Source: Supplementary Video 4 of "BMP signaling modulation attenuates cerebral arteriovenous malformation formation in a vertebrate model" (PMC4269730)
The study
The author injects one-cell zebrafish embryos of the Tg(flk1:EGFP) line with a splice-blocking morpholino against alk1, a TGF-beta family type I receptor gene, to model cerebral arteriovenous malformations. Some embryos then receive losartan (20 or 100 µmol/L, from 24 hours after fertilization) and others the solvent DMSO; uninjected embryos serve as reference.

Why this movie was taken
It is one of a set of light microscopy recordings used to observe blood flow directly in the three experimental groups. One whole fish is seen from the side, head at left and tail at right, in a single panel. No fluorescence is shown; the greenish tint is not a reporter. The text cites Videos 2 to 4 together for the injected groups; from the order, this is probably a losartan-treated alk1 morphant, perhaps at 100 µmol/L, but neither treatment nor dose is labelled. Age, frame interval and scale are not given for this movie.

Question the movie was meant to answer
Is blood flow visible in the body and tail of this fish, and what does the overall body shape look like?

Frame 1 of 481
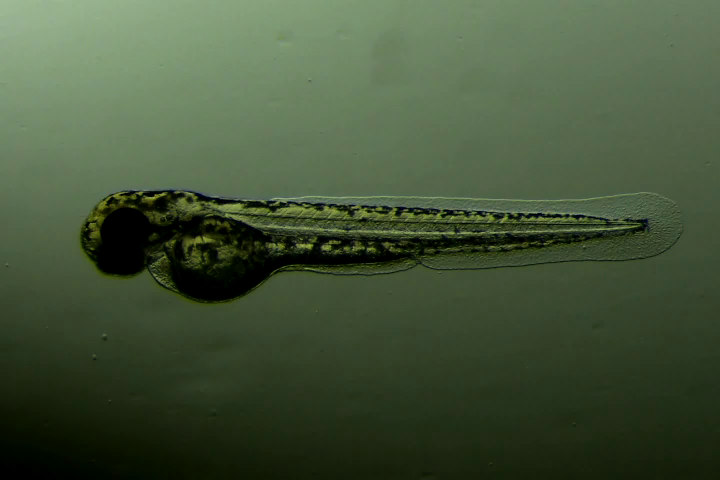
The system is a living zebrafish larva, transparent enough that its circulation can be watched directly. The heart lies between the eye and the yolk. Normally it drives blood through the aortic arches to the head and, through the dorsal aorta beneath the notochord, to the tail; blood returns in the caudal and cardinal veins, crossing the yolk back to the heart. In other work, Alk1 acts in arterial endothelium near the heart, where blood-borne BMP ligands and flow restrain vessel calibre. Without it, cranial arteries enlarge and shunt into veins, starving the trunk and tail of blood. Losartan blocks the angiotensin II type 1 receptor and can dampen TGF-beta signalling; the test is whether perfusion survives in a fish that is probably an alk1 morphant given the drug.

This larva's body axis has formed well: the trunk is straight, with chevron-shaped muscle segments, a continuous notochord and an intact fin fold. Pigmented eyes, melanophore stripes, two otoliths in the ear and a large remaining yolk suggest roughly two to three days of age. The pericardial sac bulges modestly ahead of the yolk, which could be normal for this stage or mild oedema. One still cannot show whether blood is flowing.

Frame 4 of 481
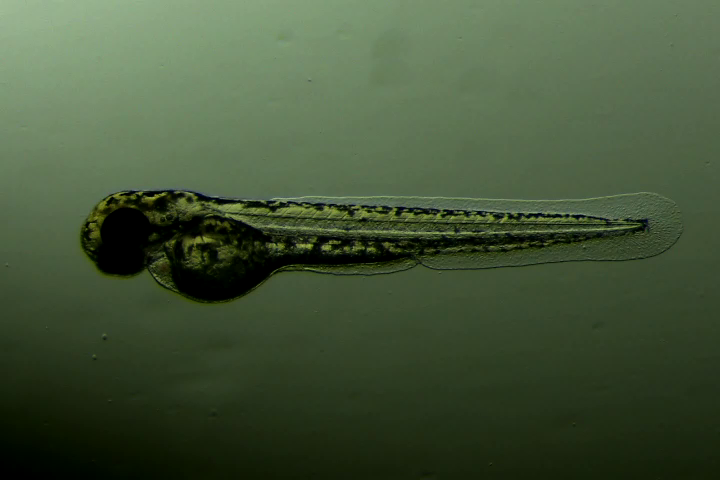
The heart is working and contains blood. Within the pericardial sac, against the front of the yolk, a faint haemoglobin-tinted patch becomes rounder and denser, as expected when red cells fill a chamber between contractions. The chamber is probably the atrium, which takes venous blood arriving over the yolk, though its walls are too faint here to separate it from the ventricle. Filling spreads over these few frames rather than happening in one jump. If the recording is near video rate, that fits part of one beat, since larvae of this age usually beat two to three times a second; the interval is not given, so no rate can be read.

Blood in the heart means red cells were made and some are reaching the inflow. There is also a first sign that they reach the trunk: beneath the notochord, the fine grain inside the dorsal aorta changes from frame to frame and shifts tailward by about a quarter of a muscle segment, while the notochord above it stays fixed. So few frames make this only suggestive. The body stays still and straight.

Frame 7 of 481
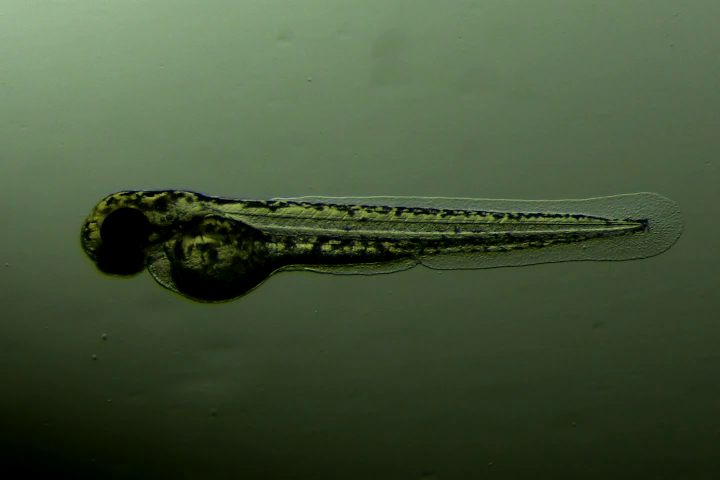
The heart chamber that had just filled now empties, so the heart is contracting and moving its blood on. The compact haemoglobin-tinted patch against the front of the yolk breaks up within three frames. Only a paler, more diffuse tint remains, lying slightly nearer the eye and the upper part of the pericardial sac. If the chamber is the atrium, its muscle has probably squeezed red cells through the atrioventricular canal into the ventricle; at this magnification neither the valve nor the ventricular wall can be resolved, so the route is inferred.

Filling followed by emptying supports the earlier reading of a beat and argues against a stagnant pool of blood, although one cycle cannot show whether the rhythm is regular. The pericardial outline and the straight trunk hold still, so body movement does not explain the change. In the dorsal aorta the red-cell grain keeps stepping tailward at about the same pace, a quarter of a segment at a time. Blood is therefore moving down the trunk even in this part of the beat, when the ventricle is probably filling rather than ejecting.

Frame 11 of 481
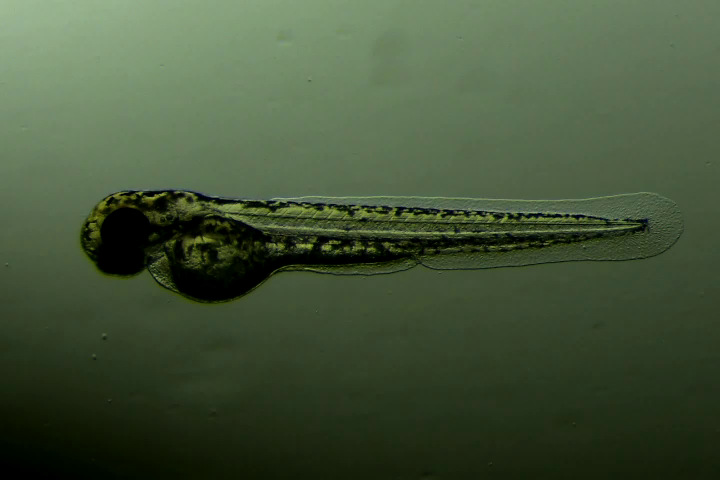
The heart goes on to the next part of its cycle, with blood probably leaving the ventricle while the atrium starts to take in venous return. The diffuse haemoglobin tint that lay toward the eye fades, and a narrower tinted wedge now lies against the front of the yolk, leaving the outer pericardial space clearer. Blood crossing the yolk would enter the atrium here, but the chamber walls remain too indistinct to separate refilling from a contracting chamber being pulled toward the yolk. The wedge is fainter than the compact patch seen earlier, so a full second beat is not yet shown.

The dorsal aorta responds at the same moment. The red-cell grain that was crisp and easy to follow loses almost half its contrast, while the notochord beside it looks as sharp as before. This is what a surge should do: cells driven by ventricular ejection probably travel too far during each exposure to leave a sharp image. The blur fits ejection into the trunk, although it hides the distance the cells move. The pericardial outline and trunk stay fixed.

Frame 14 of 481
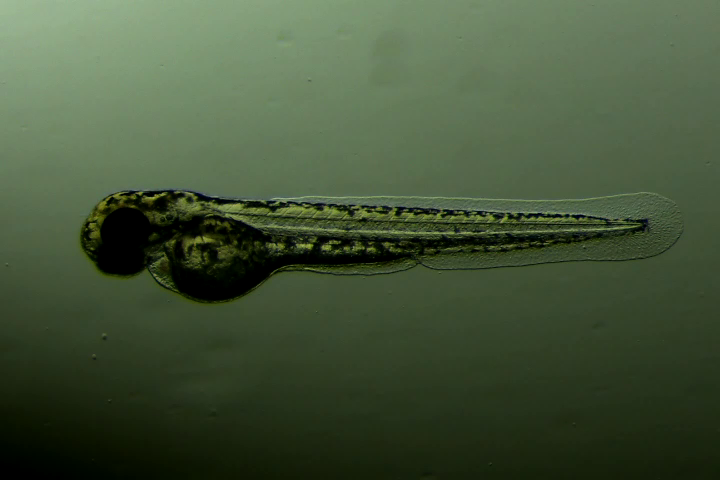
The heart fills again, so the chamber against the front of the yolk is cycling. The faint wedge of haemoglobin tint has gathered into a compact, darker patch where the first filling was seen, as expected if red cells returning over the yolk collect in the atrium before it contracts. This supports the earlier refilling reading over a contracting chamber being pulled toward the yolk, although the walls still cannot be traced.

The two fillings peak about twelve frames apart. At 25 to 30 frames per second, that spacing would be roughly two to two and a half beats per second, within or just below the 140 to 180 per minute quoted for zebrafish [PMC7554775], but the interval is unknown and two fillings cannot establish regularity. As the chamber fills, the red-cell grain in the dorsal aorta begins to sharpen again and can be followed tailward, as expected when the surge from the ventricle dies away. Venous return to the heart therefore probably includes blood that has travelled through the trunk as well as the head.

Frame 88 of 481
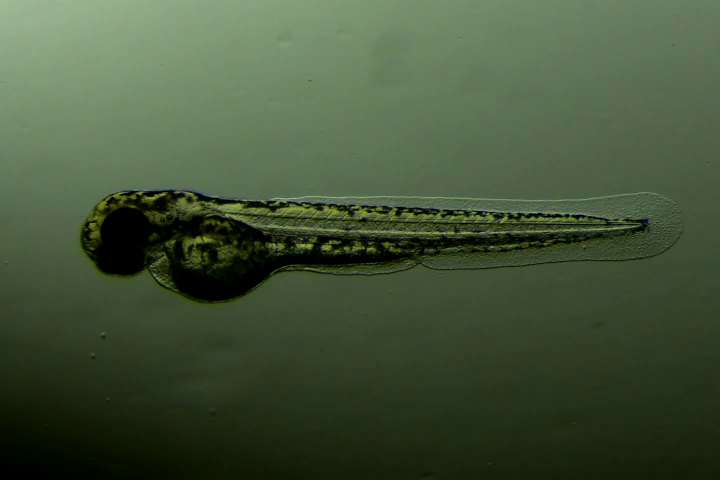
The trunk and tail of this larva are perfused, in step with a heart that keeps a steady beat. Over the last several beats, red-cell grain moves tailward along the dorsal aorta beneath the notochord, and along the caudal vein a weaker drift runs back toward the head. The aortic grain sharpens and blurs once per heartbeat, so the ventricle's pulse reaches the trunk. Some intersegmental vessels between the muscle blocks also carry cells: in some the movement is dorsal, as in intersegmental arteries, and in others ventral, as in veins. Out along the aorta and back along the vein is the circuit expected of working trunk vessels. A shunt in the head could still take part of the output, but it does not take all of it.

The haemoglobin tint against the front of the yolk gathers and fades about every twelve frames, and here it is close to its fullest. The pericardial sac is no larger and no red-cell pool is visible over the yolk, although oedema usually builds over hours and would not be expected to change in so short a recording. The trunk remains straight and still.

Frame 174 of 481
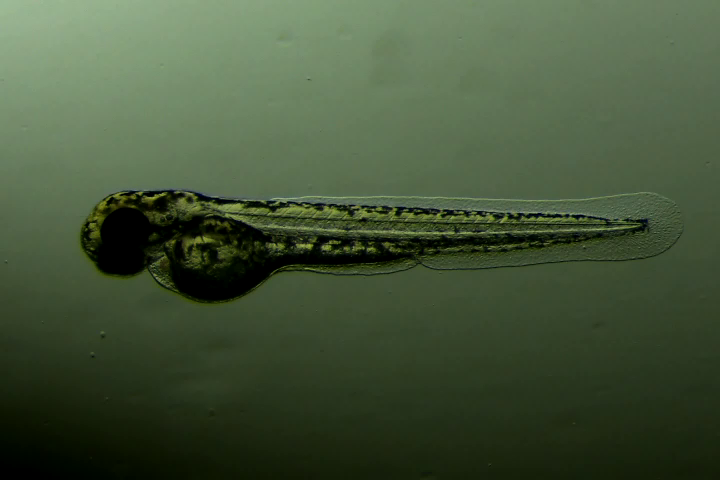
The heart is still beating at much the same pace, and its output still reaches the tail. The haemoglobin tint gathers, thins and gathers again about every twelve to thirteen frames, and the patch now forming against the front of the yolk is near its fullest, as in the first fillings. A pacemaker failure or conduction block would probably have lengthened the cycle or skipped fillings; none is evident over the beats in this stretch.

Red cells continue tailward in the dorsal aorta and headward in the caudal vein, in the directions seen before. Their speed varies within each beat: the aortic grain is fastest and most blurred while the yolk-side chamber refills, then slows and sharpens as that chamber becomes full and empties. That order fits an atrium refilling while the ventricle ejects. The aortic cells do not stop or reverse between surges in any obvious way, which suggests that the vessels carry flow forward between ejections rather than letting blood slosh back.

The pericardial sac has not enlarged and the trunk remains straight.

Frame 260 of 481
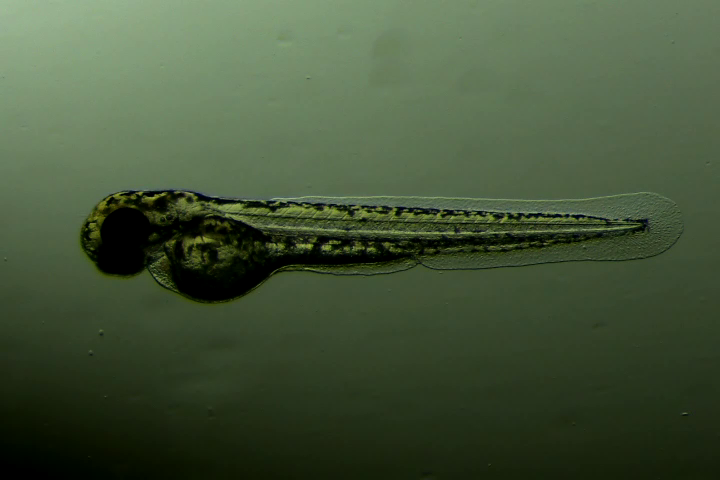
The heart goes on pumping at much the same pace, and neither the trunk circulation nor body shape has visibly changed. The haemoglobin tint against the front of the yolk is a narrow wedge that is growing, because the chamber is refilling and within about two frames of its fullest. The pericardial sac keeps its modest size, and no blood pool is visible over the yolk.

Red cells still travel tailward in the dorsal aorta and headward in the caudal vein, and the same intersegmental vessels keep the same directions, some running dorsally and others ventrally. A vessel that holds its direction over many beats is probably wired stably to the artery or to the vein. This direct evidence matters more than the healthy form of the trunk, with its clear muscle segments and intact fin fold. In other work, zebrafish embryos survive several days without any circulation [PMC7554775], so tail tissue could look sound even if alk1 loss had diverted its blood through the head. Here the tail is sound and also perfused.

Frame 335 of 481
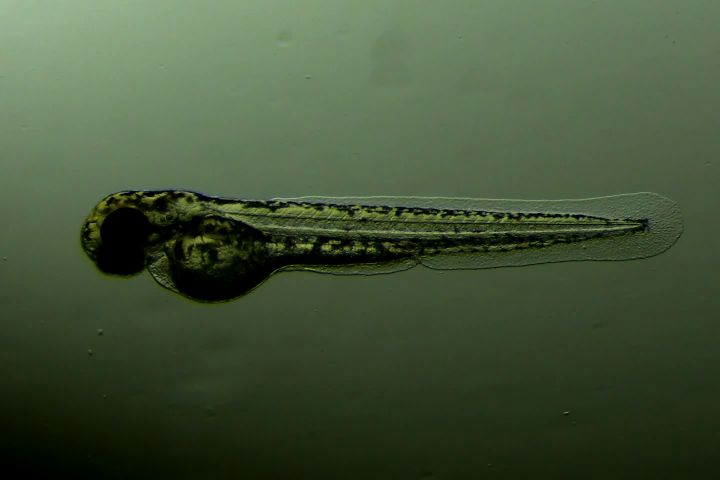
The heart keeps pumping at a similar pace, and the larva's circulation and body form have not visibly changed. In the beat just before this frame, the haemoglobin tint against the front of the yolk gathers, spreads paler toward the eye as the chamber empties, and then begins to collect against the yolk again; the present wedge is refilling. The cycle takes about twelve frames, as in the earlier beats, so there is no sign of slowing. The heart shows no net loss or build-up of red cells.

The pericardial sac has not swollen, and the trunk stays straight without a twitch. The larva is probably anaesthetised, which would silence its muscles while the heart's own pacemaker keeps it beating. The still trunk helps to show the flow: with the notochord and muscle segments fixed, the only steady movement is inside the vessels, tailward in the dorsal aorta and headward in the caudal vein. The aortic movement continues almost to the end of the muscle segments, so the pressure from the heart is enough to perfuse nearly the whole length of the tail.

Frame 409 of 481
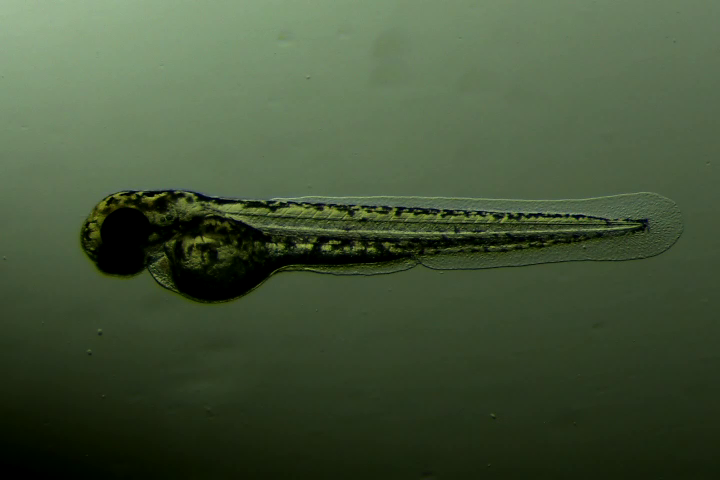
The heart is still filling and emptying, and neither its pumping nor the body form has visibly changed. A haemoglobin-tinted patch lies against the front of the yolk, a little more distinct than at frame 335. This fits a chamber, probably the atrium, nearing the fullest phase of its beat rather than a lasting build-up of red cells. The fillings still come about every twelve frames, so the pace matches the first beats and there is no slowing.

The pericardial sac keeps its modest bulge and the trunk stays straight. Red cells still run tailward in the dorsal aorta and headward in the caudal vein, so the trunk circuit has not faded over many beats. This does not by itself show that losartan rescued flow. In other work, zebrafish alk1 mutants develop enlarged cranial vessels that connect arteries directly to veins [PMC9729275], and a partial shunt could exist here beside a perfused tail; the head vessels are too dark and too small to tell.

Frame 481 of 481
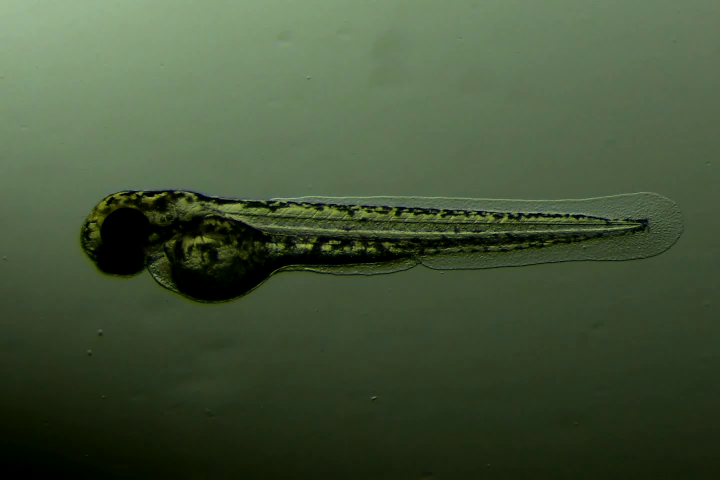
The heart is still beating at the end of the recording, and its blood still reaches the tail. In the last cycle, haemoglobin tint gathers against the front of the yolk over a few frames, as expected if red cells fill the atrium, then spreads paler toward the eye as the chamber empties; the weak patch left now is the start of another refilling. The fillings remain about twelve frames apart, so the pacemaker shows no slowing. As the last chamber emptied, red cells in the dorsal aorta stepped tailward by about a quarter of a segment at a time, and they are now blurred again, as in earlier surges.

The pericardial sac has not swollen, and the trunk and tail keep their straight form. The movie therefore shows a working heart in a well-formed larva, with flow out along the dorsal aorta, through intersegmental vessels and back along the caudal vein. Losartan may have preserved this trunk flow, but a mild knockdown or an uninjected fish could look the same; deciding would take comparison with labelled DMSO-treated morphants and a direct view of the cranial vessels.

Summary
A larval zebrafish heart receives venous blood across the yolk, passes it from atrium to ventricle, and pumps it to the head and trunk. In this larva, haemoglobin-tinted blood gathers in a chamber against the front of the yolk, probably the atrium, then clears, from frame 1 to frame 481. About 39 evenly spaced fillings follow one another, one every 12.4 frames on average, with no pause, skipped beat or slowing. At 25 to 30 frames per second this would mean roughly 2 to 2.4 beats per second, but the interval is not given.

The heart's output reaches the tail. Red cells move tailward along the dorsal aorta almost to the end of the muscle segments and headward along the caudal vein. Some intersegmental vessels carry cells dorsally and others ventrally, each keeping its direction throughout. Aortic flow pulses with the heartbeat: cells step about a quarter of a muscle segment between successive exposures in the slow phase and probably well over half a segment in the surge, which coincides with refilling of the yolk-side chamber.

The pericardial outline stays fixed while the heart moves inside it, and no blood pool is visible upstream. The trunk stays straight and still, with clear muscle segments, notochord and fin fold. Alk1 normally limits cranial vessel calibre; neither cranial vessels nor a shunt can be resolved here.

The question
The movie answers the question. Blood flow is visible in the body and tail, tailward in the dorsal aorta and headward in the caudal vein, from the first beats to the last, while the notochord, muscle and fin fold show no such displacement. It is hard to see by eye because the cells are small and the vessels run among melanophores; it shows best in the change between frames. Body shape is clear throughout: a straight axis, a well-formed tail and fin fold, and only a modest pericardial bulge. Whether losartan preserved this flow cannot be judged from this fish alone, because its treatment is unlabelled, and neither the completeness of the knockdown nor the head circulation is shown.

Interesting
First, the trunk circuit looks complete, but a perfused tail does not exclude a partial cranial shunt. I am confident of the flow and its directions, less so of its speed, since about one frame in three repeats the one before and the surge blurs the cells. Timed high-speed imaging of red-cell velocity in the tail and cranial vessels of labelled groups would measure how the output is divided.

Second, two parts of the heart redden in turn: the eye-side part becomes tinted about four to five frames after the yolk-side part. The aortic surge comes next, as the yolk-side part refills. This order fits atrium, ventricle, then ejection, with moderate confidence because no wall or valve is resolved. A myocardial reporter such as myl7:GFP, imaged at higher magnification, would separate the chambers and reveal any backflow.

Third, the pericardial sac bulges modestly but does not change over about 39 beats. It could be normal for the stage or mild oedema from venous congestion, vascular leak or morpholino toxicity; I cannot tell which. Measuring sac area over days in stage-matched controls, DMSO morphants and alk1 mutants would help.

